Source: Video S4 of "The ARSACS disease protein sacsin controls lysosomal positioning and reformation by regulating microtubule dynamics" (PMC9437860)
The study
The authors study sacsin, the very large protein whose gene is mutated in the neurodegenerative disease ARSACS, and ask whether it has a role in organelle transport and positioning. They compare normal cells with cells lacking sacsin or JIP3, an adapter for microtubule-based transport.

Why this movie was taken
It is the control for the knockdown movies. Cultured rat cortical neurons (from embryonic day 18) were transduced with lentivirus carrying a non-targeting shRNAmiR, then imaged live with LysoTracker, a dye that labels lysosomes. The virus cassette also carries emGFP, which is not described as shown here. Single panel, greyscale, apparently with inverted contrast (signal dark). Images were taken at 60 frames per min (1 s apart); the printed clock runs from 00:00 to 03:00, read as min:s, which fits that rate. Scale bar 10 µm. File number and caption agree on the identity, but no label in the frames gives the treatment.

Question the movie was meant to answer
Where are the LysoTracker-labelled lysosomes in control neurons, and do they move or stay in place, and in which directions?

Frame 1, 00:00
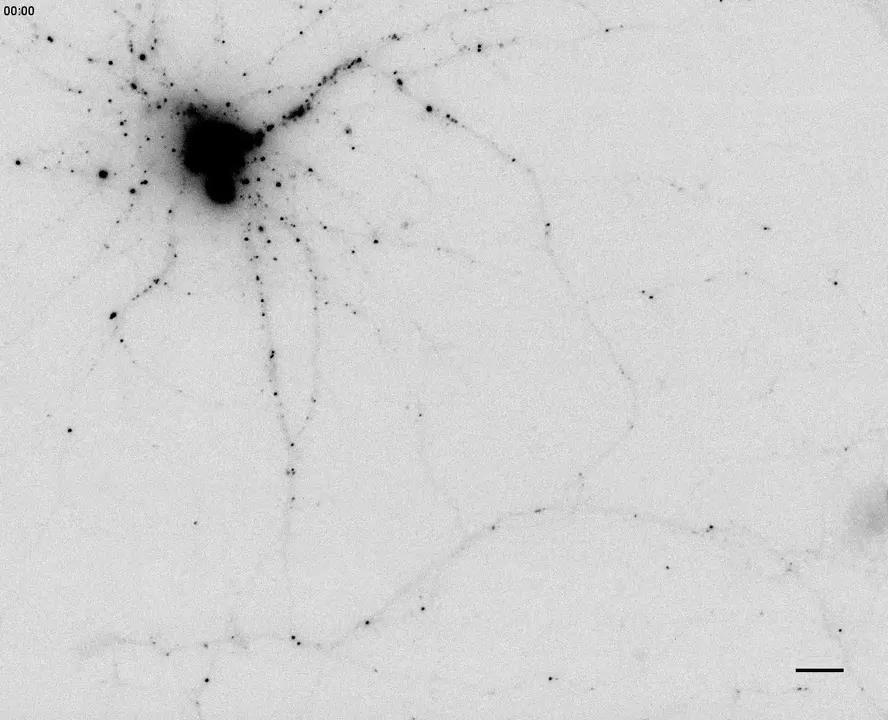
This cultured cortical neuron keeps most of its degradative machinery at the cell body while also supplying branches that run far beyond it. LysoTracker accumulates in acidic compartments, so the dark puncta are lysosomes, probably along with late endosomes and autolysosomes that the dye cannot tell apart. In neurons generally, kinesins carry these organelles outward along microtubules, and dynein brings them back toward the soma, where most mature degradation takes place. Axonal microtubules point plus-end out, whereas those in dendrites have mixed polarity. Adapters such as JIP3 link cargo to the motors, and the study asks whether sacsin also affects this traffic. This non-targeting control sets the baseline.

At the start, the acidic organelles are heavily concentrated in the soma, which is too saturated to resolve individual ones. They also pack into the thick process leaving it, probably a major dendrite, while the thinner neurites around the soma hold separate puncta strung along their length. Farther out, long thin processes, possibly axons of this or neighbouring cells, carry only scattered lysosomes, with no large distal accumulation evident. Puncta differ in size and intensity, which could reflect organelle size, acidity or clustering. A single frame cannot show which are moving or in which direction.

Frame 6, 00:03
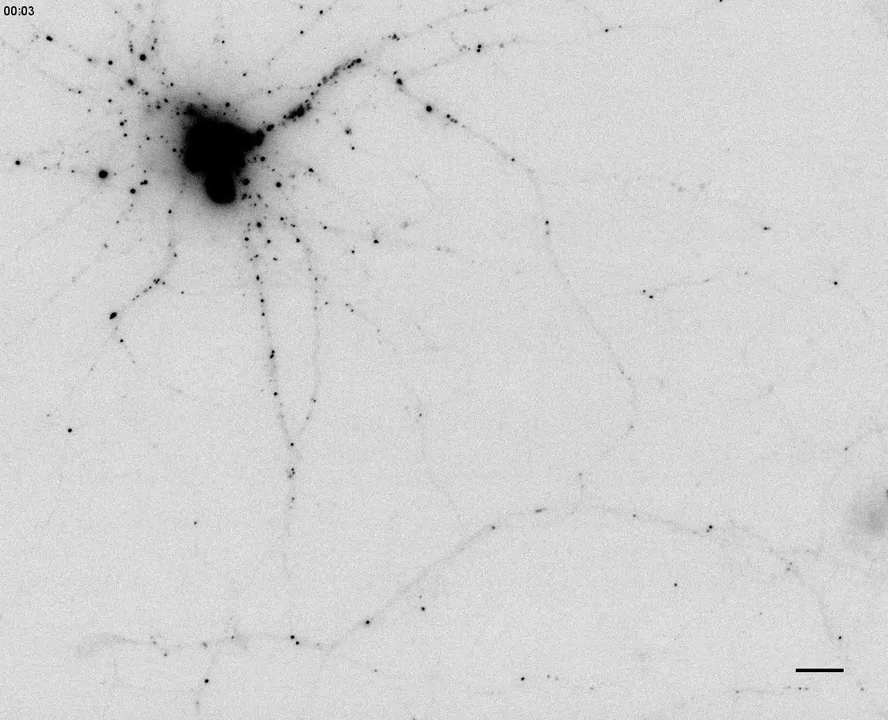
Only a small share of the lysosomes are being hauled by motors over these three seconds. Most hold position, including those packed into the thick proximal process and those strung along the long neurites. They are probably tethered, or their opposing motors are in balance.

On a faint, thin process far from the soma, one lysosome barely moves for the first second, then runs about 5 µm in the next two. Roughly 2.5 µm/s in one direction is far too fast and directed for diffusion and fits microtubule transport, at the quick end of the speeds known for these organelles. I cannot trace that process to a soma, so kinesin or dynein could be the driver. A second distal lysosome shifts about 4 µm in smaller, uneven steps.

Near the soma, movement is slower and in both directions: a large organelle or cluster moves about 1 µm outward, while another on the opposite side creeps slightly inward. Control traffic is therefore sparse but not one-way.

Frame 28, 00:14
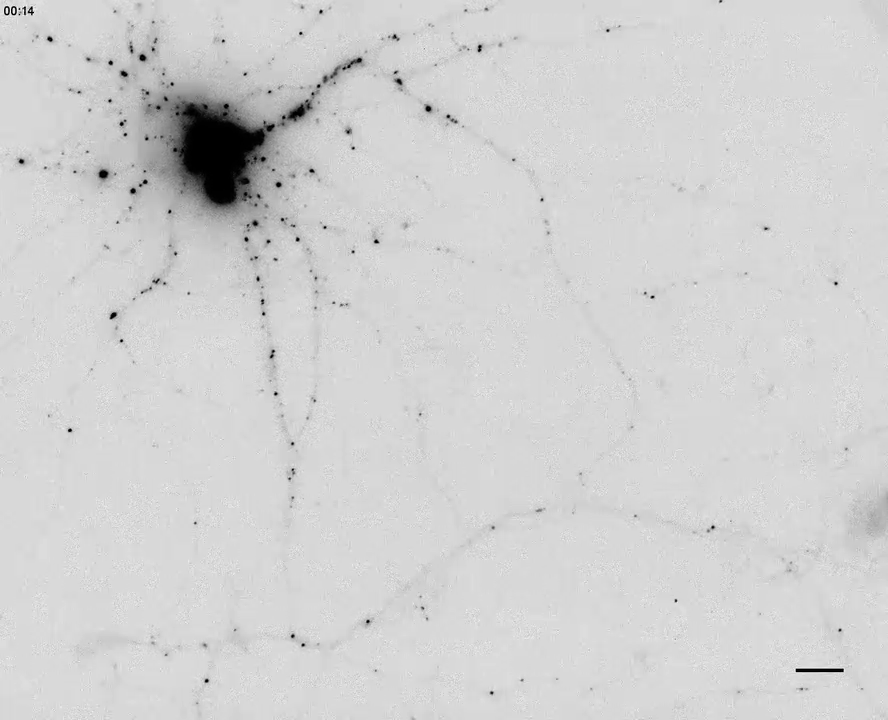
Motors keep moving a minority of lysosomes in separate, intermittent runs while the store in the soma and thick process stays put. On the long process arching away from the thick one, a lysosome sits still for several seconds, then travels nearly 5 µm toward the thick process by 00:14. If the process belongs to this neuron, that is inward transport, probably by dynein if it is an axon. A pause followed by a directed run suggests that a tether is released or one motor set gains control.

The large organelle or cluster near the soma continues outward by about 2 µm in 11 s, roughly 0.2 µm/s. Such slow progress could reflect opposing motors or drag from crowding. Far from the soma, one lysosome shifts about 7 µm and then appears to park, while another drifts about 3 µm. Most puncta along the proximal neurites keep their spacing, so this control neuron combines stable positioning with bidirectional traffic.

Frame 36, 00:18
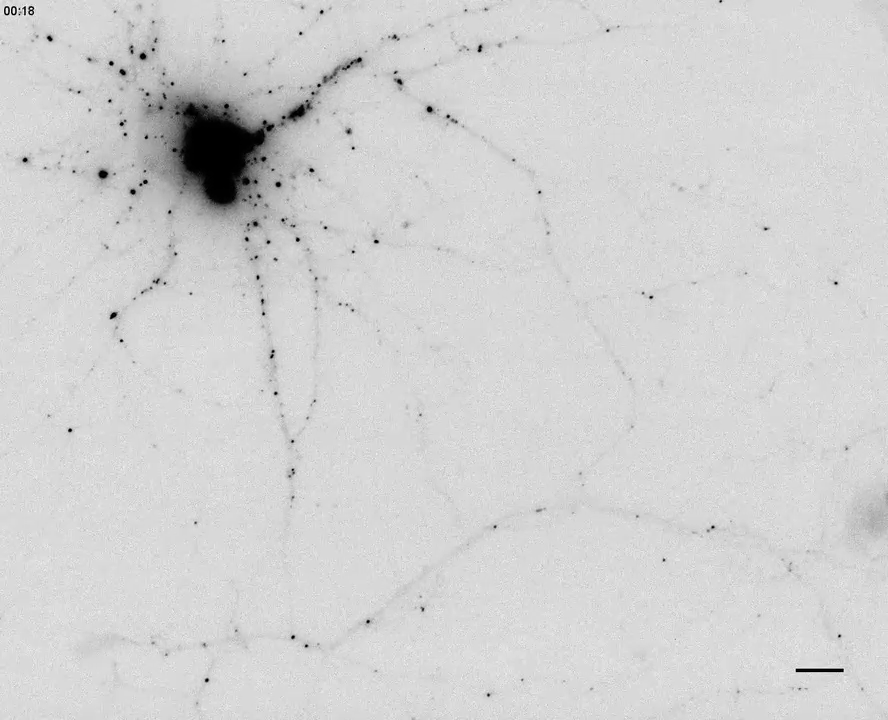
One lysosome far from the soma makes the longest run of this interval, showing that the motors can sustain transport in this control neuron while most organelles stay parked. It is probably the one that had been drifting away from the long process, so it has turned round: it covers about 9 µm in 4 s back toward that process, at up to about 2 µm/s or more, then eases off. That fits processive hauling along a microtubule after a switch of motor or track, with the changes in speed perhaps reflecting load or the number of engaged motors. Its neurite is too faint to trace, so its polarity and motor remain unknown.

On the arching process, the lysosome that ran earlier sits about 2 µm closer to the thick process, so that journey is continuing in steps.

Closer in, a lysosome on the far side of the soma from the thick process creeps almost 1 µm inward, while a large organelle shifts less than 0.5 µm outward. The puncta strung along the proximal neurites keep their places, which favours tethering or balanced motors over a general lack of motor activity.

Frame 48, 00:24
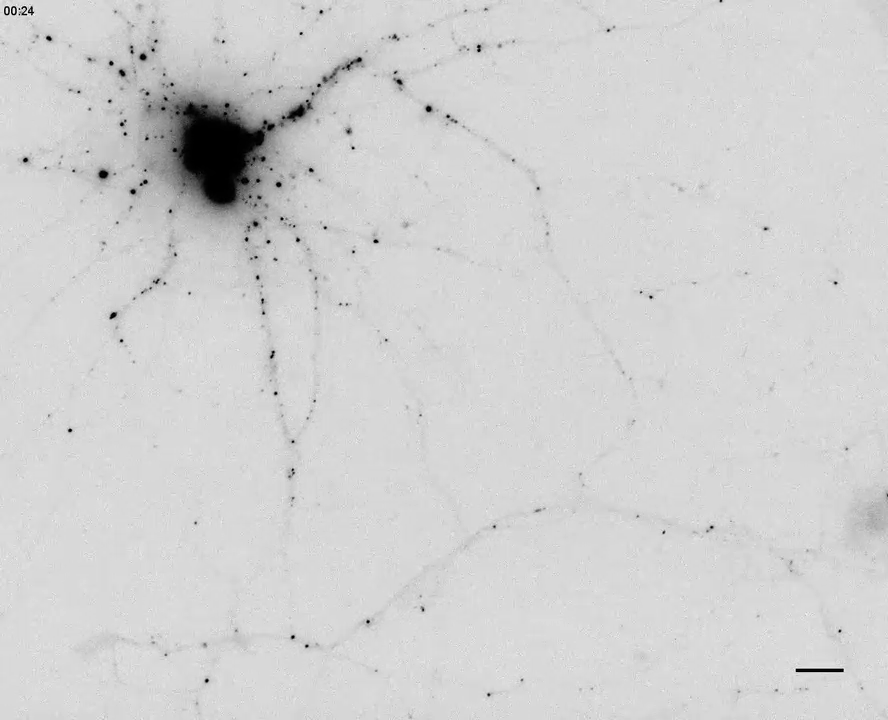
This neuron exports a lysosome over a long distance, giving the clearest fast outward run so far. On a thin neurite that appears to come from this soma, one lysosome leaves a small row of stationary puncta and travels nearly 10 µm away from the cell body in 6 s without visibly reversing. It covers about 5 µm in the first two seconds, then slows and proceeds in uneven steps, perhaps as engaged motors drop off or the cargo meets obstacles. Kinesin is the likely driver if this is an axon; in a dendrite, mixed microtubule polarity means dynein could also carry cargo outward. Its neighbours stay behind, so departure is controlled organelle by organelle.

Far from the soma, another lysosome creeps at first, then speeds up, ending some 5–6 µm nearer the long process; its own neurite is too faint to assign polarity. The puncta along the paired proximal neurites largely hold position, and around the soma displacements are mostly below 1 µm.

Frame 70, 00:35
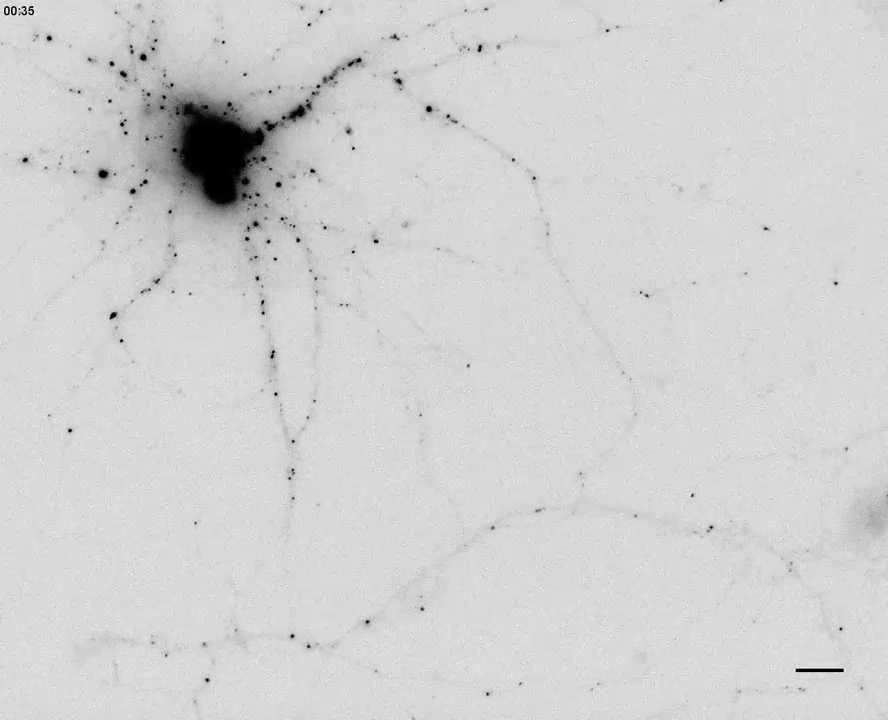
The exported lysosome keeps going, making outward transport by far the longest run yet in this control neuron. Over these 11 s, the organelle that left the stationary row covers another 18 µm or so away from the soma, averaging about 1.7 µm/s without visible reversal. Its heading bends along the way, as if it were following a curved or branching neurite too faint to see. The earlier slowing was therefore not the end of the run. Probably several motors share the load, so the cargo stays on its track when one lets go.

Inward traffic runs at the same time: on the arching process, a lysosome edges about 2 µm closer to the thick process. Far from the soma, another moves nearly 10 µm, crossing the long process rather than joining it, so it probably travels in a separate neurite.

Near the soma, most lysosomes shift less than 0.5 µm. One large body now looks like two touching organelles, suggesting a cluster moving as one unit.

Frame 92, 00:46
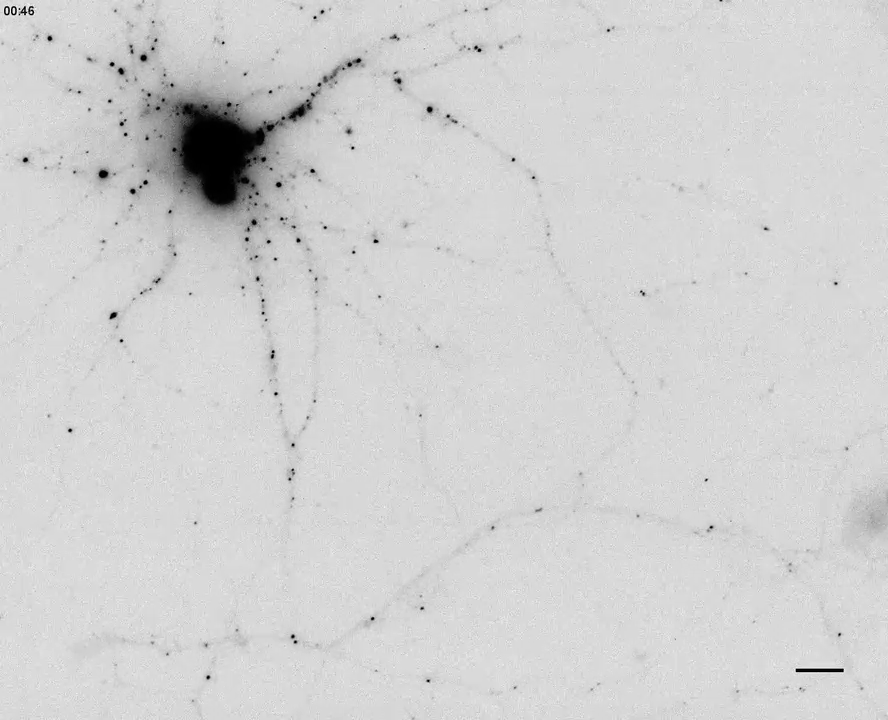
The exported lysosome reverses, so its long outward trip was not one-way delivery. It holds almost still for the first few seconds, then comes back about 7–8 µm toward the soma in steps, with a pause partway. The return roughly follows the line it took outward, which suggests the same neurite. The cargo probably carries both motor types, and control passes between them after a stall. If the neurite is an axon, that means kinesin giving way to dynein; in a dendrite, a switch to an oppositely oriented microtubule could do the same.

On a thin distal neurite beneath the long process, another lysosome travels about 12 µm at just over 1 µm/s toward where that neurite meets the process. A third moves about 4 µm in the first few seconds, then parks. Near the soma, the touching pair turns and shifts only about 0.5 µm, still together, which supports a physical link. Lysosomes on the arching process and paired neurites mostly stay in place.

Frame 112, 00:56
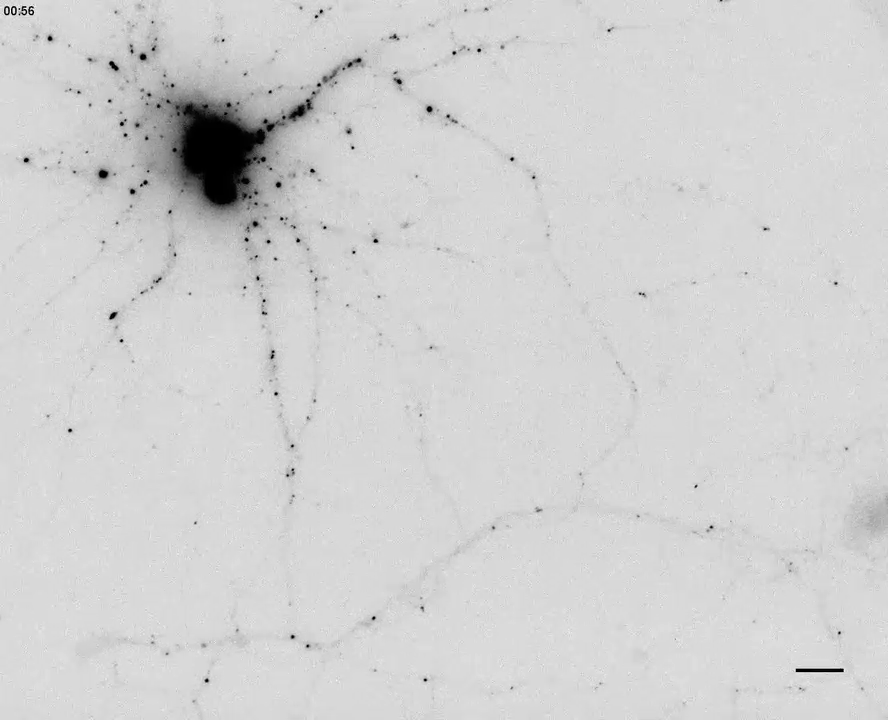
Lysosomes that have been creeping near the soma now meet. On the side of the soma opposite the thick process, the touching pair, probably the one followed earlier, moves about 1.5 µm outward in 10 s and closes on a neighbour that barely shifts, leaving a short row of closely apposed organelles. At under 0.2 µm/s, the pair still moves as one unit, so a single cargo may consist of linked organelles; slow speed fits drag or opposed motors. Contact could lead to fusion or exchange, but these outlines show only apposition.

The reverse happens on the long distal process: two adjacent lysosomes separate, one leaving about 3 µm along it within roughly 5 s and then parking while its partner stays. Proximity alone therefore does not bind organelles together. Another distal lysosome shifts 2–3 µm in uneven steps.

The exported lysosome wavers on its way back. It creeps about 4 µm nearer the soma until 00:53, then gives back about 3 µm by 00:56, as expected if inward and outward motors on one cargo take turns. Most puncta along the paired proximal neurites hold position, so the stable store persists.

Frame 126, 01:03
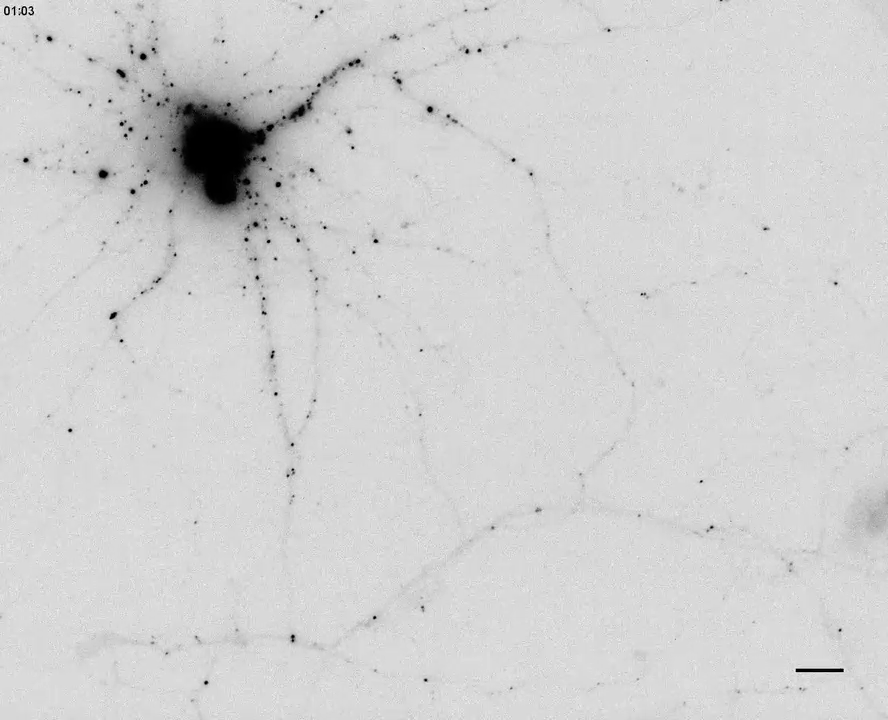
Grouped lysosomes can reverse together, so the slow outward creep near the soma was not a committed direction. On the side opposite the thick process, the short row formed by the meeting organelles now moves about 2 µm inward over 7 s, roughly 0.3 µm/s, and keeps its order. The neighbour that had barely shifted appears to travel with the rest, suggesting that contact has become attachment. The row's bumps now look smoother, which could mean tighter apposition or fusion, but blur from movement would look similar.

Single cargoes move very differently. On the thin distal neurite beneath the long process, a lysosome, dimmer than the earlier runner there, covers 8–9 µm in about 4 s away from the junction with that process, then stops, opposite in direction to the earlier run on that route. The exported lysosome hovers, then ends about 2 µm nearer the soma.

On the long distal process, the lysosome that left its partner earlier comes back about 3 µm and rejoins it, mostly late in the interval. The partner may mark a favoured stopping site, though the return could be chance. Puncta along the paired proximal neurites still hold position.

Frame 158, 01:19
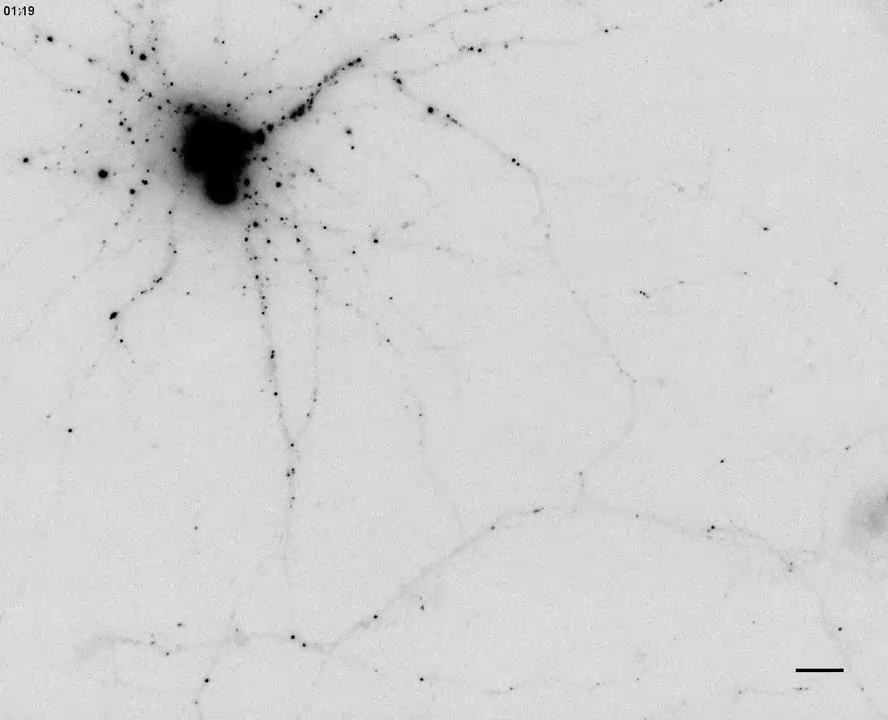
Motors send another lysosome outward from near the base of the paired neurites, so the anchored store there sits beside an active track. The organelle rests by a larger stationary neighbour until about 01:12, then runs about 10 µm away from the soma in 5 s, close to 2 µm/s, and parks among puncta that do not move. Kinesin is the likely driver if this is an axon; in a dendrite, dynein could also carry it outward, since dynein supports transport of late endosomes in both directions there (PMC10035078).

The lysosome exported earlier comes about 7 µm nearer the soma in two spells, so its return is continuing rather than failing. On the arching process, the inward-moving lysosome ends a pause of about 30 s and closes nearly 4 µm on its neighbour, mostly in the first half of the interval, until the two almost touch.

On the long distal process, the rejoined pair separates again within about 5 s, and the two then stay roughly 3 µm apart. This third change weakens the idea of lasting attachment and suggests local shuttling between two stopping places. Another distal lysosome moves about 6 µm away from this process midway through the interval.

Near the soma, the grouped row slows to only about 1 µm further inward. Its outline looks lumpy again, favouring clustered organelles over complete fusion.

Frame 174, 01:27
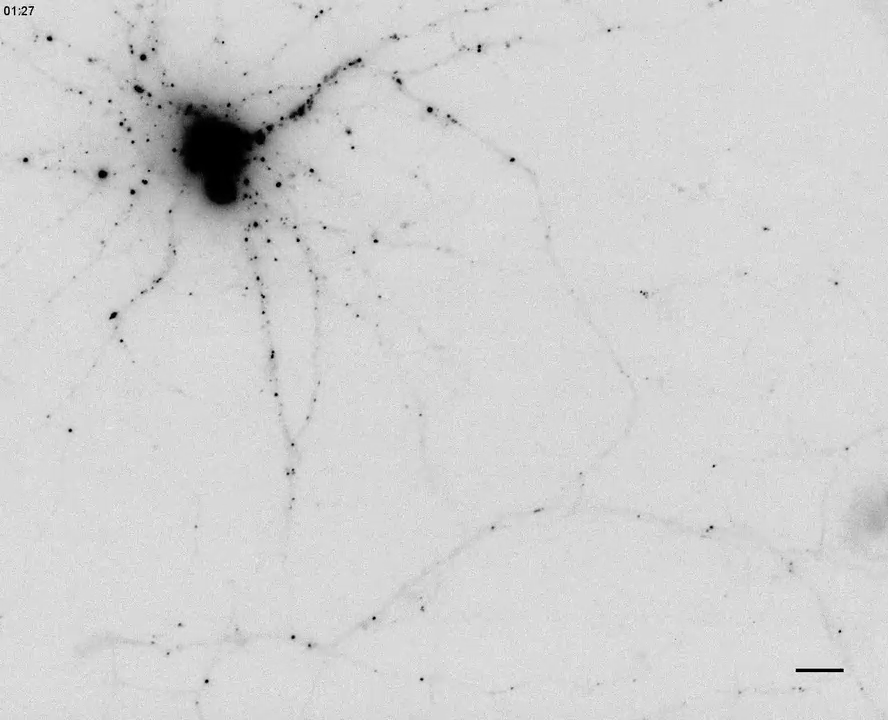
Motors now haul the grouped lysosomes decisively toward the soma, reversing the slowdown I noted last time. The row on the side opposite the thick process advances about 4 µm in 8 s, slowly and unevenly at first, then at close to 1 µm/s in the last seconds. It swings its long axis as it goes and stays compact, so the organelles are probably linked and pulled as one load. The late acceleration could mean that more inward-directed motors engaged or that an obstacle was passed. The row ends almost against another lysosome that barely moved.

Single cargoes restart in both directions. On the paired neurites, the lysosome that had just parked waits until about 01:22, then goes about 9 µm farther from the soma, slipping past stationary neighbours. The exported lysosome waits until about 01:23, then comes about 8 µm nearer the soma, passing a fainter parked one. Parked organelles therefore do not block the track.

On the arching process, the lysosome that had reached its neighbour can no longer be told apart from it: one punctum replaces two. That could be overlap, fusion or the departure of one. A distal lysosome waits for most of the interval, then shifts about 2–3 µm toward the long process. The rest of the paired-neurite store holds position, so recruitment remains local to each organelle or group.

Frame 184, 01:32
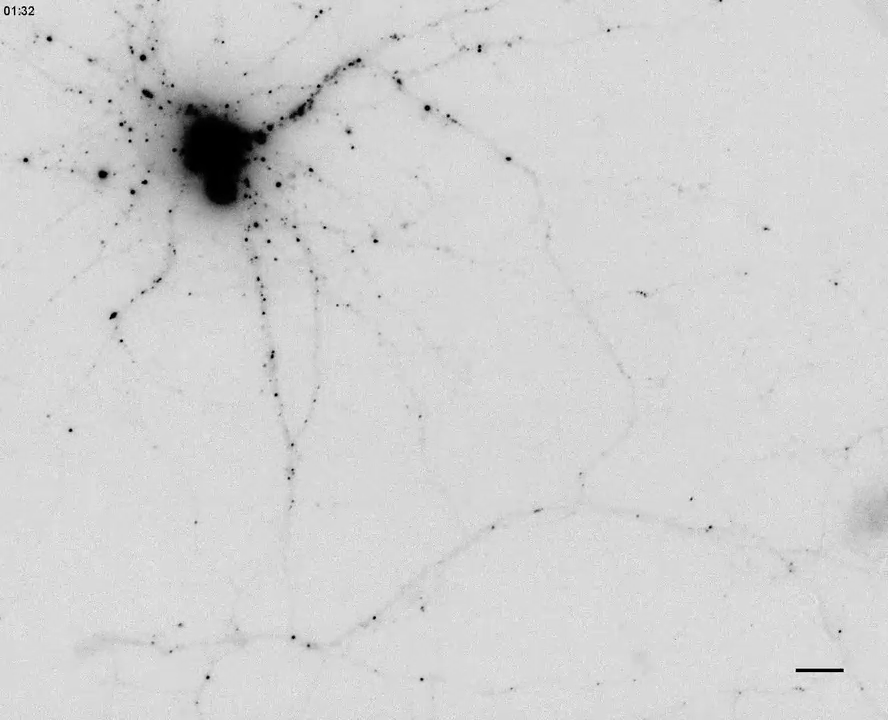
The linked lysosomes are pulled another 2 µm or so toward the soma, mostly in a single step midway, and then almost stop. They now abut or overlap the neighbour they had been approaching, with no gap visible, so that organelle has probably joined the cluster or become an obstacle to it. The outline remains lumpy, which favours apposition over completed fusion.

The exported lysosome is still coming home along the faint branch beside the paired neurites. It gains 4–5 µm in steps, slows beside a stationary neighbour and passes it; the neighbour keeps its place. On the paired neurites, the outward-bound lysosome goes the other way, about 9 µm in 5 s, past the large anchored pair. A parked organelle can slow a moving one but leaves room on other microtubules or beside it.

Far from the soma, the lysosome that had just started moving is now in a sustained run, covering 8–9 µm toward the long process at about 1.7 µm/s. The rest of the paired-neurite store still holds its spacing.

